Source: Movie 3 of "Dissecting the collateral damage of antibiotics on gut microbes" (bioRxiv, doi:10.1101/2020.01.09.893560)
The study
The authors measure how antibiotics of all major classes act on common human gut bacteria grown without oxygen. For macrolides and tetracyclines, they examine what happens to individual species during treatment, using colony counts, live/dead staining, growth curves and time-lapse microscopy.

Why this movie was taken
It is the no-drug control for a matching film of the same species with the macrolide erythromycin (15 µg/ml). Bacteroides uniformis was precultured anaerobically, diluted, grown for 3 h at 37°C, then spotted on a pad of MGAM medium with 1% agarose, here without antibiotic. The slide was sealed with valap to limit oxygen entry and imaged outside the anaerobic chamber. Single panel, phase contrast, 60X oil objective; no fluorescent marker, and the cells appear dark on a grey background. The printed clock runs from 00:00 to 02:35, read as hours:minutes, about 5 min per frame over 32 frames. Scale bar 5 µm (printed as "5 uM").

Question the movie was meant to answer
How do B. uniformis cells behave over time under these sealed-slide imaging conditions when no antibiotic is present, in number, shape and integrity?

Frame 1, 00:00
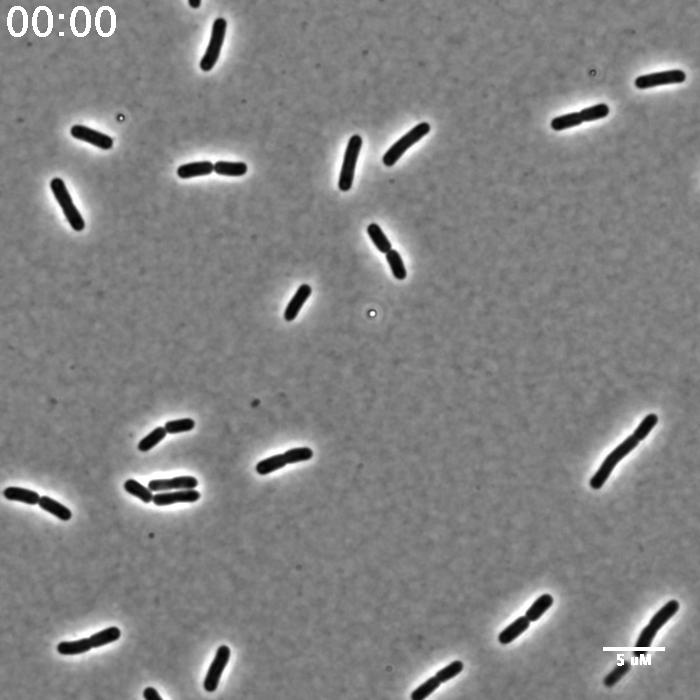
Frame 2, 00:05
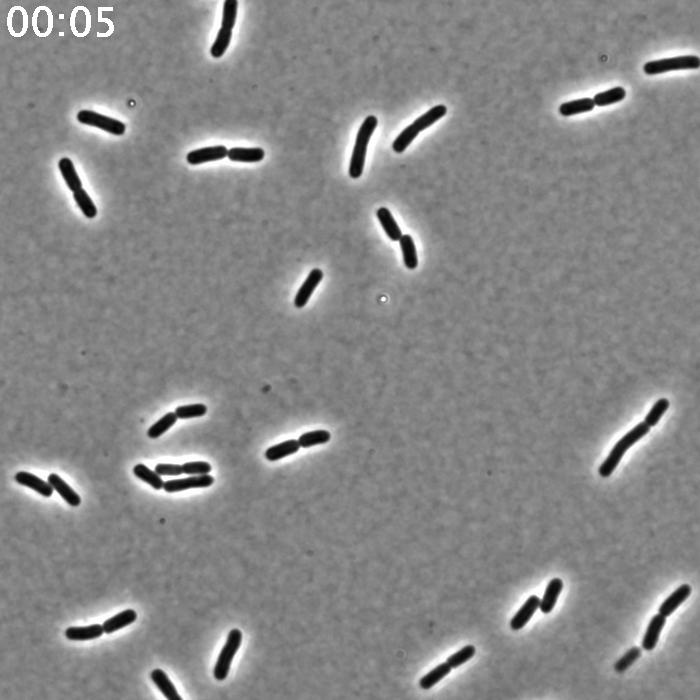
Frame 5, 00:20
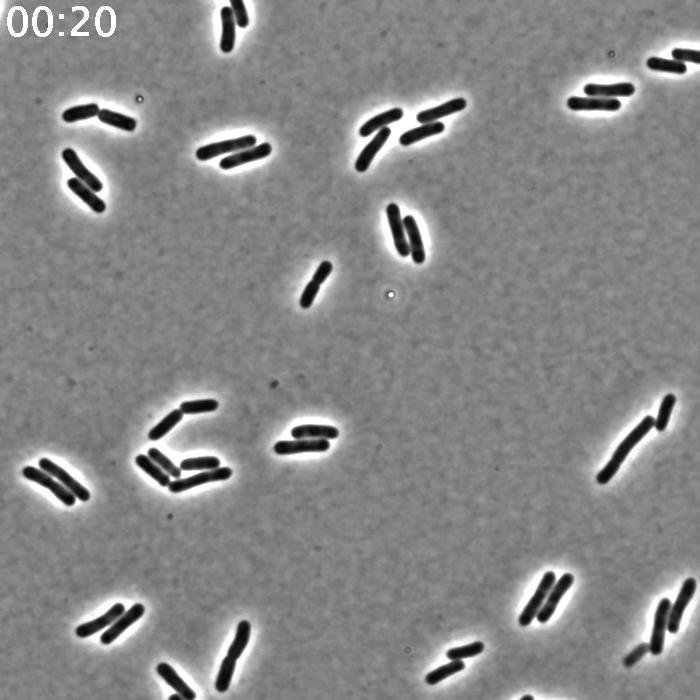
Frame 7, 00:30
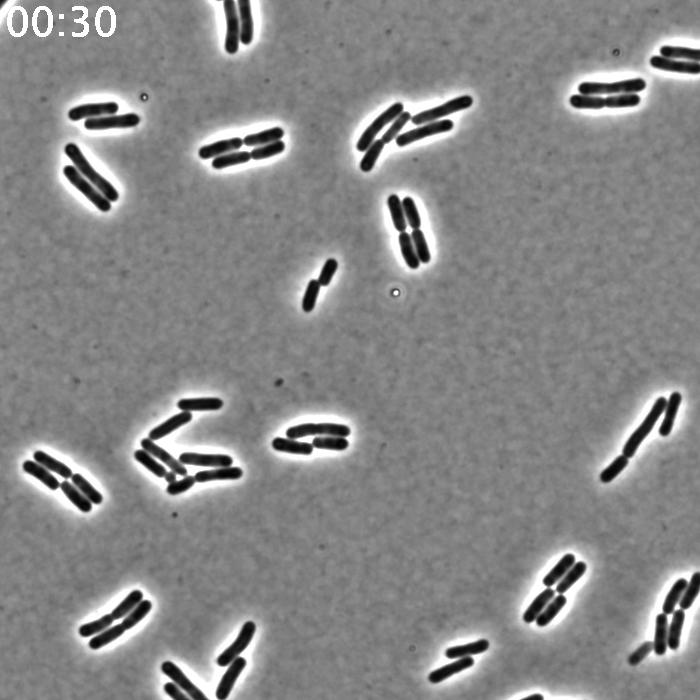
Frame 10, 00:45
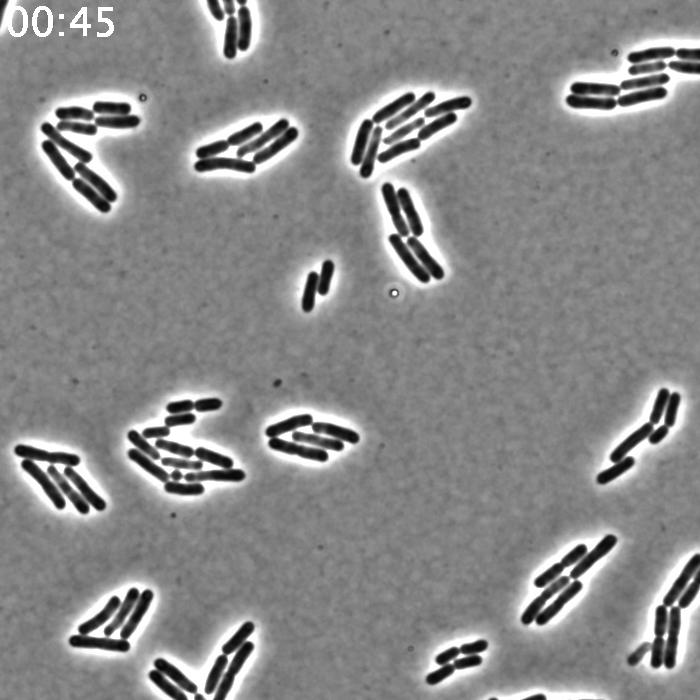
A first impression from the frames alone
One drug-free lineage repeatedly places septa off-centre and ends as a filament of about 16 µm. Seen: the long founder pinches short daughters from one end at about 00:00-00:20 and again at 00:25-00:30. Its group then produces a very short polar body at 01:10-01:20 and a long remainder of about 8 µm at 01:50. That remainder keeps elongating to about 16 µm by 02:35 with no clear split, while neighbours divide to about 2 µm. Wall synthesis therefore continues while septation is rare and misplaced. Recurrence in one family suggests an inherited defect in division-site control or a persistent state, such as a Min/FtsZ imbalance or a DNA-damage response to oxygen. Inference: the cause is unknown, and descent of the final filament from the founder is followed by position in crowded frames, so it is probable rather than proven. Such filaments could be mistaken for a drug effect in the erythromycin film.

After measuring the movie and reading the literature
One untreated gut-bacterium family keeps making long cells
In a drug-free film of the gut bacterium Bacteroides uniformis, one unusually long starting cell (1 family, 1 film) kept growing at normal speed but divided too rarely and mostly away from the middle, and one descendant rod reached about 16 µm while cells around it were about 2-3 µm.

Untested first: this is one family in one phase-contrast film, with no membrane dye, DNA stain or oxygen reading. The cause, and whether it is inherited, cannot be tested here.

A rod-shaped bacterium normally doubles its length and splits in the middle. Of eight founders with a clear septum in the first frame, seven place it at 0.47-0.52 of their length; the eighth, already 8 µm long, places it at 0.32. Weaker off-centre dips occur in other founders; most of those I followed then divided near the middle by eye, one ran off the frame, and others were not followed.

I followed the long founder's main line. Six of six septa were off-centre. Three divisions brought it down to 4.4 µm. Instead of settling, it grew to 7 µm, shed a polar cell of about 1 µm, reached 12 µm and split at 0.30. The 9 µm product grew to 16.6 µm including its tip. It lies on the open colony edge to frame 29, so descent is firmer than the reader claimed. It also divides late, shedding a tip cell of about 1.5 µm, which the reader missed.

Growth is normal: 36-38 min doubling against 37-39 min for the whole field.

Two results weaken the claim. From frame 27 a dip at mid-length is as strong as a septum that opened elsewhere on this line, so the final rod may be two cells; a touching neighbour is an alternative. It is shown as one cell only to about 10.4 µm, apart from the undivided 12 µm stage. And although two 6-7 µm edge cells trace to the same founder, at least one rod outside the family also reaches 6-7 µm. Only lengths above about 8 µm are unique to it.

An inherited fault in division-site control is therefore partly supported. Early off-centre septa may be ordinary recovery, as in E. coli filaments after infection. Re-lengthening after 4.4 µm is what recovery does not explain, and suggests a lasting shortage of divisions. A pure Min-type fault is less likely because the first polar cell grew from 1 to 2 µm, unlike E. coli minicells. Oxygen blocks division in Desulfovibrio, but in almost all cells.

The paper says only that untreated cells kept growing; Figure 2 shows no such cell. No other movie repeats it, and no other drug-free B. uniformis film exists. It is a new case of a known kind, and a caution that some long cells need no drug.

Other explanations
1. Ordinary recovery of a filament, septa about one unit from a pole. For: two septa at 0.32, daughters about 2.4 µm, normal growth; E. coli filaments do this. Against: length rises again after the 4.4 µm stage. 30%; it likely explains the first two septa.
2. Min-type loss of site control. For: polar cells of 1.0-1.5 µm plus filaments. Against: the first polar cell grows, whereas E. coli minicells cannot grow and divide. 10%, inside the broad class.
3. Oxygen entry. For: low oxygen filaments Desulfovibrio at normal growth rate. Against: 95% of cells there, one family here, founder long at time zero. Under 10% as direct cause; earlier damage untested.
4. Closed septum in the final rod. For: mid dip of prominence 50-67 in frames 27-30, similar to or above a septum that opened in frames 23-24. Against: flat to frame 26, neighbour contact at the dip, no opening in 25 min. 40% that at least one is closed by frame 32. It would not remove the undivided 12 µm stage: that rod showed only shallow dips (about 20) until frame 22.
5. Colony-edge effect. For: the long cells lie on a free edge. Against: other edges mostly hold cells of about 3-5 µm. 5%.
6. Contaminant: same width, contrast and growth; under 3%, untested.

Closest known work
Nearest opened: PMC9233674, E. coli filaments after infection. Same: rods pinch off an end (about 75% of first divisions away from mid-cell). Differs: infection-induced; progeny return to symmetry in about four generations. Left as new: in one drug-free Bacteroides line, the rod shortened to 4.4 µm and then lengthened again.
PMC4672049 (opened): Desulfovibrio vulgaris at 0.02-0.05% oxygen elongates at normal rate without septation in 95% of cells. Differs: population-wide.
PMC6147132 (opened): E. coli minC minicells cannot grow and divide. Differs: the small cell here grows.
Wehrens 2018, Curr Biol (reference 31 of PMC9233674; not opened): a lead only. Bacteroides searches found no single-cell division study, which is not proof of absence.

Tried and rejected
First segmentation failed on isolated cells and excluded the filament; second crashed; third still misses it in most frames. Polar-cell line profiles ran into neighbours in 5 of 7 frames and were replaced by contours. Rejected: 'never splits'; 'all cells over 6 µm belong to this family'; a pure anucleate-minicell reading. Off-centre dips in other founders were followed rather than dismissed.

